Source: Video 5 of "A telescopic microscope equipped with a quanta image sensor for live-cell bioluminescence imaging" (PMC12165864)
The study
The authors build a microscope around a very sensitive low-noise camera to film bioluminescence, light made by a luciferase enzyme and its substrate without excitation light, and test it on live cells.

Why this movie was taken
It is part of a set filming cells with luciferase sent to different places. Here, mouse embryonic fibroblasts (MEFs) stably express NanoLuc luciferase carrying the Lck myristoylation/palmitoylation sequence (Myrpalm–NLuc), which targets it to the plasma membrane. The only signal is NanoLuc light, with Nano-Glo Live Cell Substrate. It is one panel in false colour; no colour key is given, but dark purple appears to be weak and pale yellow strong. Contrast is set high to show weak signal, so bright areas may look saturated. Frames were denoised by deep learning. The caption gives 2 s exposure (the methods say 1 s for this line); the frame interval is not stated separately. No clock or scale bar is visible; the camera pixel is 423 nm at the sample, but the movie's scaling is not stated.

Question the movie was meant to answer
What luciferase signal, if any, is present inside and outside the cells, and does it change over time?

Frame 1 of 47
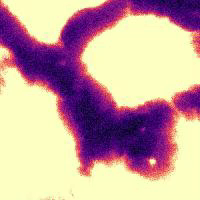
These mouse embryonic fibroblasts carry NanoLuc on the inner face of the plasma membrane, where the Lck sequence's myristoyl and palmitoyl groups anchor it in the lipid. The enzyme oxidises a cell-permeable furimazine-type substrate using oxygen and emits light without needing ATP, so signal marks where enzyme, substrate and oxygen meet. Membrane that leaves a cell could carry its luciferase along: in other cells, acylated reporters of this kind label shed microvesicles, exosomes and fragments of retraction fibres. The experiment asks whether such material glows outside the cells and whether it moves or changes.

At the start, the fibroblasts are strongly luminescent. Taking pale as strong, they fill the broad pale areas, saturated by the contrast setting, so their internal membranes cannot be judged. The dark branching network is the cell-poor space between them. The graded signal at its borders could come from thin cell margins, but probably includes blurred light from the bright cells.

Within this space, one compact, strong spot lies near a cell margin, and fainter spots sit farther into the gaps. They could be released vesicles, membrane remnants left on the substrate, or tips of protrusions too thin to see. A single frame cannot separate these, or show whether they move.

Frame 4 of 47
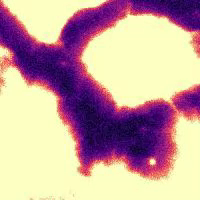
The luminescent material between the fibroblasts largely holds still over these few frames. The compact spot near the cell margin stays in place and remains strong, and the two clearest faint spots in the gaps also keep their positions. That persistence argues against freely diffusing vesicles: a 100 nm exosome in watery medium would typically wander micrometres during a single one- to two-second exposure and smear out. The spots are more likely membrane held in place, either stuck to the substrate or still joined to a cell by a process too dim to see. Their light shows that they contain active NanoLuc supplied with substrate and oxygen.

The faint spot in the wider gap looks weaker in the latest frame, but the difference is close to the photon noise, so it does not yet show loss of enzyme or membrane. The cell borders mostly hold, except that the fibroblast across the wide gap from the large oval cell shows a slight local bulge in its bright edge at frame 4. It could be a small bleb or ruffle, a vesicle at the cell's surface, or membrane coming into focus.

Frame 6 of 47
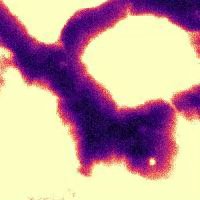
One fibroblast's margin is changing shape. On the side of the wide gap away from the large oval cell, the local bulge in its bright edge has grown at frames 5 and 6 into a clear, blunt shoulder carrying membrane-anchored NanoLuc. It stands out well above the flicker along the other borders. A small bleb or ruffle would fit, as would a vesicle budding from the surface or lying on it, or an internal membrane compartment moving under the edge. The light is continuous with the cell, so these cannot be separated yet.

The compact spot near the other cell's margin again holds its place, as attached membrane would. Because it is saturated, a modest loss of its light would not show.

The faint spot in the wider gap is weaker and barely stands out from its surroundings, while the one in the narrower gap remains visible with a smaller loss. A shared fall in substrate should dim both in proportion, so if the stronger fading is real, a local cause is more likely: the fragment may be lifting out of focus, or its few enzyme molecules may be losing activity. With so few photons, noise or denoising could still explain it.

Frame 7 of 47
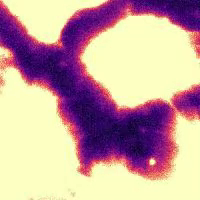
The bulge on the fibroblast across the wide gap from the oval cell loses its sharp shoulder. Its bright edge draws back toward the earlier outline, while weaker light spreads along the margin, with a faint new patch a few micrometres along it on the gap side. Luminescent membrane may be leaving the bulge, either as a flattening bleb or ruffle or as a vesicle starting to move. The patch and the fading bulge could also be unrelated, because no light joins them clearly.

The faint spot in the wider gap is again a little more distinct, in the same place, so the membrane fragment that probably produces it still holds working NanoLuc. This weakens the earlier suggestion that its enzyme was failing or the fragment was lifting away. Photon noise, with denoising, is now the simpler explanation for the dip, although a small, reversible focus shift remains possible. The spot in the narrower gap and the strong one near the cell margin also stay put.

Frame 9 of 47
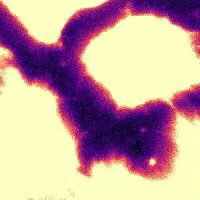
Luminescent membrane now stands out on the gap side of the fibroblast across from the oval cell. The patch that was faint at frame 7 is stronger at frame 9 and reaches into the gap, while the bulge a few micrometres along the margin has mostly flattened. A vesicle or membrane fragment moving out from the bulge would fit, as would a thin protrusion growing beside it. The two places are not joined by a clear trail of light, so departure from this cell is likely but not shown.

In the wider gap, the faint spot is compact and distinct at its old position, so its probable membrane fragment still contains active enzyme and has not drifted off. This further weakens the idea of permanent loss raised at frame 6. The sharpening need not mean more emission, because the surrounding gap also looks slightly darker in a single step that video encoding could produce. The strong spot and the narrower gap's spot stay put.

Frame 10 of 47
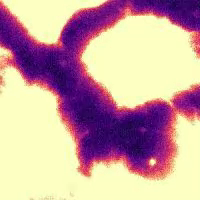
The luminescent membrane beside the fibroblast has moved farther into the cell-poor space, forming a short, slightly hooked feature at the margin. Its centre lies about half its own width farther from the bright cell edge than at frame 9, and it collects clearly more light. A vesicle or membrane fragment working outward during the exposure would leave such a curved trace. A thin protrusion, such as a small ruffle or filopodium-like process, would look similar, and more membrane coming into focus could add light. A weak glow still links it to the margin, so separation is not yet shown.

The gap has brightened again, so its earlier darkening is better explained by noise or video encoding than by substrate use. The faint spot in the wider gap looks softer but stays put, as does the strong spot, still consistent with held membrane.

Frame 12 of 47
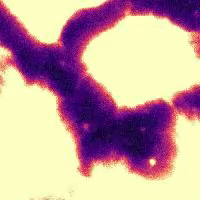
The luminescent membrane beside the fibroblast has become a separate, mobile particle. The hooked feature becomes a diffuse patch and then a compact, round spot about one particle width along the margin and slightly farther from it, while the strong spot and the one in the wider gap hold still, ruling out stage drift. The hook was therefore probably the path of a vesicle or membrane fragment during the exposure rather than a stable process.

The particle looks sharper, as it would if it moved less within each exposure. It also gives more light in total, by roughly half on the display scale, so concentration of the same photons is not the whole explanation; coming into better focus would add to it. A small, free exosome should still smear, so a larger vesicle, or one held by a tether or the substrate, fits better. A protrusion with a swollen tip remains possible. Its light can be followed back to the bulge seen at this margin in frames 4–6, which suggests that it came from, or first lay against, this cell. Pinching off was not resolved, and a dim tether could be hidden.

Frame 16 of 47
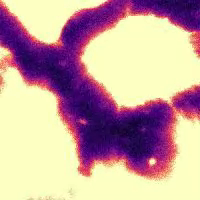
The NanoLuc-bearing particle is still moving, creeping alongside the fibroblast margin at a nearly constant distance while staying compact. From frame 12 to frame 16 it shifts by roughly its own diameter, in steps with the same overall heading; the nearly motionless strong spot and wider-gap spot rule out stage drift. So small a shift, with so little blur, further weakens the free-exosome reading. The particle is more likely a larger vesicle or membrane fragment that is loosely held, perhaps on a thin, unseen process.

Actin-driven retrograde flow carries particles along filopodia toward other cells, but at about 1–5 µm per minute [PMC2518865]. If these exposures follow one another without pauses and the movie keeps the camera's native sampling, the particle covers about 2.7 µm in 3–6 s, far too fast for that process. A slow local current, a swinging tether or hindered diffusion fits better, although a handful of steps cannot choose between them.

In the latest frame the particle is elongated along its largest recent step, as expected if it moved during the exposure. It remains well lit, so its enzyme still has substrate. Neither fusion with the cell nor release is visible.

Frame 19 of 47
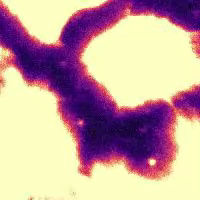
The NanoLuc-bearing particle nearly pauses beside the fibroblast. After its larger step it moves only small distances, ending about half its own diameter from its frame 16 position and slightly closer to the margin. In the latest step it turns, heading back a little along the margin as it closes in. Its light gathers at frame 17 into its sharpest and brightest spot so far, and the total light also rises by about a fifth, as better focus and less movement during the exposure would both produce. It is compact and round again, near the margin-facing end of the streak seen at frame 16, which favours movement during that exposure over a change in fragment shape or a second particle.

Uneven steps and a turn fit a vesicle or membrane fragment on a loose tether, or one diffusing slowly near the cell surface. The steps are small enough that the turn is tentative.

The particle still appears separate from the margin, so uptake or fusion is not shown. The cell borders, the strong spot and the wider gap's faint spot hold their positions.

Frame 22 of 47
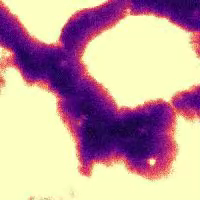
The NanoLuc-bearing particle breaks out of its near-pause. It stays compact through frame 20 and edges closer to the fibroblast margin at frame 21. At frame 22 its light is abruptly split between a weak spot beside the margin and a fainter patch about one particle diameter away, reaching back into the gap.

The simplest reading is a vesicle or membrane fragment that lingered near its old place, then moved during the exposure, spreading its photons along a path and dimming without losing enzyme or substrate. The strong spot barely changes, so a field-wide substrate drop is unlikely. A slipping tether or hindered diffusion could produce this pause and jump; steady inward transport or fibre retraction fits less well, because the patch lies farther from the margin. Splitting, a second particle or partial defocus would look similar, and later frames should show whether one spot or two re-forms. Uptake by the cell is not shown, since light persists outside the margin.

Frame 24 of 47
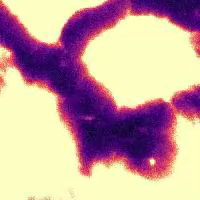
The NanoLuc-bearing particle has reversed course and moved away from the fibroblast margin. By frame 23 the weak spot beside the margin is gone, leaving a single faint streak where the outer patch lay. At frame 24 the streak is brighter and longer, reaching slightly farther into the gap. The re-formation of one feature favours frame 22's reading of a single vesicle or membrane fragment caught mid-jump over a split in two, though loss of a separate margin-side particle from focus remains possible.

The reversal argues against sustained retrograde transport or fibre retraction as the main cause, and against uptake by this cell. Hindered diffusion, a swinging tether or a local current fits better. The streak suggests the particle is still moving within each exposure, spreading its photons without losing enzyme, but a thin process lying in the gap would look similar, and video encoding may exaggerate its straight edges. The cell borders and strong spot hold still, while the wider gap's faint spot softens within its usual flicker.

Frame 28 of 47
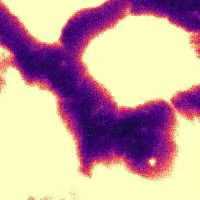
The NanoLuc-bearing particle is crossing the gap toward the large oval fibroblast. At frame 25 its streak has shortened into a tilted spot farther from its earlier margin. By frame 27 the light has shifted about one particle diameter farther and become a faint, grainy patch, which moves on again and is a little clearer at frame 28. Frame 26 repeats frame 25, so there is no pause to explain.

The steps share a heading, along the spot's tilt, so the patch is very probably the same vesicle or membrane fragment still travelling. It gives roughly two thirds of its frame 25 light, spread over a wider area, as movement during the exposure or a drift out of focus would produce. The steady heading suggests a local current, a moving tether or transport along a membrane bridge too dim to see; random diffusion alone would turn more often.

The strong spot persists, and the narrower gap's faint spot is still visible, so field-wide substrate loss is unlikely. Contact with the oval cell is not shown, because the patch lies outside its bright margin.

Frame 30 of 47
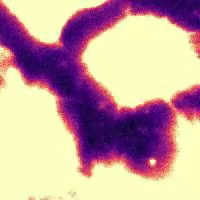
The NanoLuc-bearing particle keeps approaching the large oval fibroblast. The grainy patch of frame 28 moves on and brightens at frame 29 and becomes a more distinct, rounder spot at frame 30, having covered about one particle diameter toward that cell's bright edge. The heading is the same as before, which strengthens the reading of one vesicle or membrane fragment crossing the gap without losing its enzyme or running out of substrate. It now probably moves less within each exposure or is returning to focus. Some of the apparent gain may be blurred cell light, which adds more signal nearer the margin.

A small ruffle from the oval cell could add signal here, but would not explain light that arrives from the gap. Neither binding nor uptake is shown. The strong spot and the narrower gap's spot stay put. The wider gap's spot has declined gradually since about frame 9 and is at its faintest so far; reduced focus or enzyme activity could cause that, as could denoising.

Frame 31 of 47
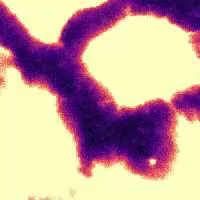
The NanoLuc-bearing particle has entered the graded light at the margin of the large oval fibroblast. Subtracting the margin's usual glow leaves a local excess one further step along the same path, now elongated and at least as bright as at frame 30. Its light still lies outside the saturated part of the cell. This fits a vesicle or membrane fragment continuing across the gap until its signal overlaps the cell's thin edge or blurred light. A small ruffle of the oval cell could add to the glow. Contact, passing above the cell edge, membrane fusion and uptake would all look alike here, so none is shown; a spot reappearing in the gap would argue against uptake.

The gap darkens slightly in one step, and straight-edged patches near the margin point to video encoding rather than substrate loss. The narrower gap's spot dims at the same frame, probably for the same reason. The strong spot keeps its place and brightness, and the wider gap's faint spot remains where it was, consistent with held membrane that still contains active enzyme.

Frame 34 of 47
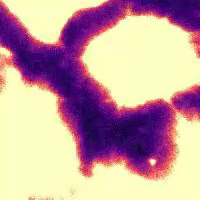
The NanoLuc-bearing particle's light moves deeper into the margin of the large oval fibroblast. Frame 32 repeats frame 31; at frame 33 a small, brighter patch sits within the graded margin, and by frame 34 it has advanced again, to within about one particle diameter of the saturated part of the cell. The saturated edge swells slightly at the same place, while the weak trace on the gap-facing side has mostly gone.

A vesicle or membrane fragment reaching the cell would fit this best, because the light follows the line of its crossing. A ruffle forming there by coincidence is less likely but not excluded. The particle could be binding the cell surface, passing over or under the thin edge, or entering; the movie gives no depth to tell these apart, so uptake is possible but not shown.

The strong spot stays in place and saturated, and the wider gap's faint spot remains weak at its old position, so a large field-wide loss of substrate is unlikely.

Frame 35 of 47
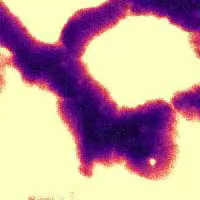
The particle's light merges with the large oval fibroblast. What remains of the local excess now touches the saturated part of the cell, where the edge is still slightly swollen, and no separate NanoLuc-bearing particle has returned to the gap. From the edge of one fibroblast to the edge of the other, the crossing since frame 22 follows a nearly straight line. If exposures are continuous and sampling is native, about 16 µm takes 11–22 s, roughly ten times or more the speed of actin retrograde flow [PMC2518865]. A local current, or a vesicle carried along an unseen membrane bridge, would fit such a run; a random walk would rarely be so straight. The end of the crossing shows overlap with the oval cell, not uptake.

The gap darkens again, most clearly between the cells in its wide part, in one step that noise or video encoding explains better than substrate depletion. The wider gap's faint spot stays weak at its old position, and the strong spot stays put. Both still behave like held membrane carrying active enzyme.

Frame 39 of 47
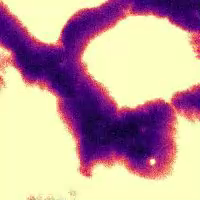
Luminescent membrane probably still lies at the edge of the large oval fibroblast where the particle's light merged. A weak local excess, with a slightly swollen bright edge, persists there through frame 39, and nothing separates back into the gap. Attachment to the cell would fit, as would a particle resting over or under its margin, or a small ruffle. Uptake is still unshown.

The membrane fragment that probably produces the wider gap's faint spot still holds NanoLuc supplied with substrate and oxygen this late in the movie. After its long decline it recovers at frames 36–37 without leaving its original position and is still visible at frame 39. Recovery fits a reversible change in focus, or denoising of few photons, better than loss of enzyme.

The other fibroblast borders and the strong spot hold nearly steady, with no visible new shedding. The saturated area of the cells has shrunk very slightly since the start, but because the cells are saturated, most of any decline in their emission could pass unseen.

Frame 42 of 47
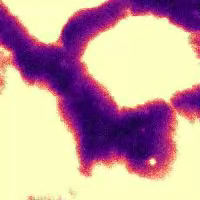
The last trace of the particle's light at the edge of the large oval fibroblast fades into the usual flicker at frame 40, and no separate particle returns. The slight swelling of the bright edge recedes with it. The membrane could have spread into or under the cell, moved out of focus or left; a fading this small, in one of the darkest frames, cannot show fusion or uptake.

Beside the strong spot, the neighbouring fibroblast's bright edge reaches slightly farther into the gap at frames 41 and 42, by well under a micrometre. A small spreading of the cell margin would fit, as would a slight focus shift.

The strong spot and the wider gap's faint spot keep their places. The narrower gap's spot is weak at frames 40 and 41 and begins to recover at frame 42, so loss of its membrane or enzyme is not shown. The gap is brighter at frame 42, undoing the earlier darkening, and progressive substrate depletion would not simply reverse, so noise or video encoding remains the better explanation.

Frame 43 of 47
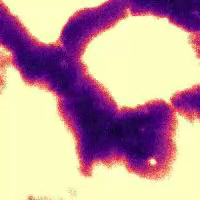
The fibroblasts and their held membrane do not visibly change over this single step. The strong spot stays in place and saturated, and the wider gap's faint spot remains at its old position with much the same contrast. The probable membrane fragment there therefore still carries active NanoLuc supplied with substrate and oxygen. The weak spot in the narrower gap also continues its recovery, which favours reversible dimming or flicker over loss of membrane or enzyme.

The wide gap darkens slightly again while the cell borders hold still, reversing the previous brightening. This back-and-forth fits noise or video encoding better than steady substrate use. A tiny new speck in the gap is no larger than the noise grain, so it is not evidence of a shed vesicle or of the moving particle's return.

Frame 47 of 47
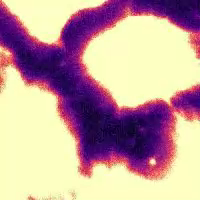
The fibroblasts end the movie with small, mixed changes at their edges and only a hint of lower emission. The saturated area of the cells has shrunk by about 2% since frame 1, gradually rather than in a late drop. The edge of the large oval cell and that of the fibroblast below the wide gap have drawn in by less than a micrometre if the movie keeps native sampling. Gradual substrate use or enzyme inactivation would fit, but the fibroblast margins beside the strong spot and on the particle's starting side have moved slightly outward, so small shape or focus changes must contribute. The gap's abrupt darkening at frame 47, with blocky texture, fits video encoding better than a sudden biochemical change.

The strong spot and the wider gap's faint spot keep their places, so their probable held membrane still carries working NanoLuc with substrate and oxygen. The moving particle does not return. Overall, the movie shows luciferase signal outside the resolved cell margins, both held and mobile. The mobile particle appears from beside one fibroblast and merges with the light of another, but pinching off, fusion and uptake are not resolved.

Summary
The fibroblasts carry NanoLuc anchored by acyl groups to the inner face of the plasma membrane, where it oxidises its substrate with oxygen and emits light without ATP. Light outside the cells therefore probably marks membrane that carries active enzyme; in other cells a palmitoylated NanoLuc reporter labels the inner membrane of released vesicles [PMC7539214]. No clock is shown, so times are frame numbers. Frames 2, 8, 14, 20, 26, 32, 38 and 44 repeat the frame before and are not pauses.

The cells stay bright and largely keep their outlines. One strong spot and faint spots in the wide and narrow gaps hold their positions, as expected for membrane stuck to the substrate or tethered to a cell. A bulge grows on the margin of the fibroblast across the wide gap from the large oval cell at frames 4–6 and flattens by frame 9, as a mobile feature appears beside it at frames 7–10. The feature rounds up by frame 12, moves beside the margin to frame 16 and nearly pauses at frames 17–21. From frame 22 it crosses the gap in a nearly straight line, enters the oval cell's graded margin at frames 31–34 and merges with its bright edge at frame 35. A weak excess remains there until frame 39.

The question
The movie answers this largely for location and change, but not for mechanism. Luciferase signal is strong in the cells, but saturation hides how it is distributed within them and most changes in brightness. Signal also lies outside the resolved cell margins: frames 1–47 show the stationary spots, and frames 12–34 show the mobile particle. The extracellular signal changes over time mainly by movement. The particle also gains light as it rounds up and loses light as it crosses, which focus and motion blur can explain without any change in enzyme. The wide gap's faint spot declines until about frame 30 and recovers by frame 37, again without moving. Cell emission may fall slightly: the saturated area shrinks gradually by about 2%, but some edges advance while others recede. Vesicle identity, pinching off, fusion and uptake are not shown, and dim tethers could be missed.

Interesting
First, the particle travels from one fibroblast's margin to another's (frames 22–35). If exposures of 1–2 s follow one another and sampling is native, as the scale bars and clocks of companion movies suggest, it covers about 16 µm in 11–22 s, at least ten times as fast as actin retrograde flow [PMC2518865]. A random walk with the same steps would almost never be so straight. A local current, a moving tether or transport along a membrane bridge too dim to see could drive it; no bridge is visible. I am confident of the motion and have low confidence in the cause. Inert beads to report currents, with a membrane label and actin or microtubule inhibitors, would test it.

Second, the particle seems to come from the bulging margin (frames 4–12). A budding vesicle, a bleb or a particle already resting on the cell would fit. Confidence in the link is moderate, because the light is not clearly continuous between frames 6 and 9. Faster imaging with a membrane-scission marker would help.

Third, its light merges with the oval cell and fades after frame 39. Binding, passing over or under the edge, fusion and uptake would look alike; confidence in arrival is moderate and in uptake low. Unlabelled recipient cells mixed with NanoLuc donors, a pH-sensitive tag and endocytosis inhibitors would separate these.

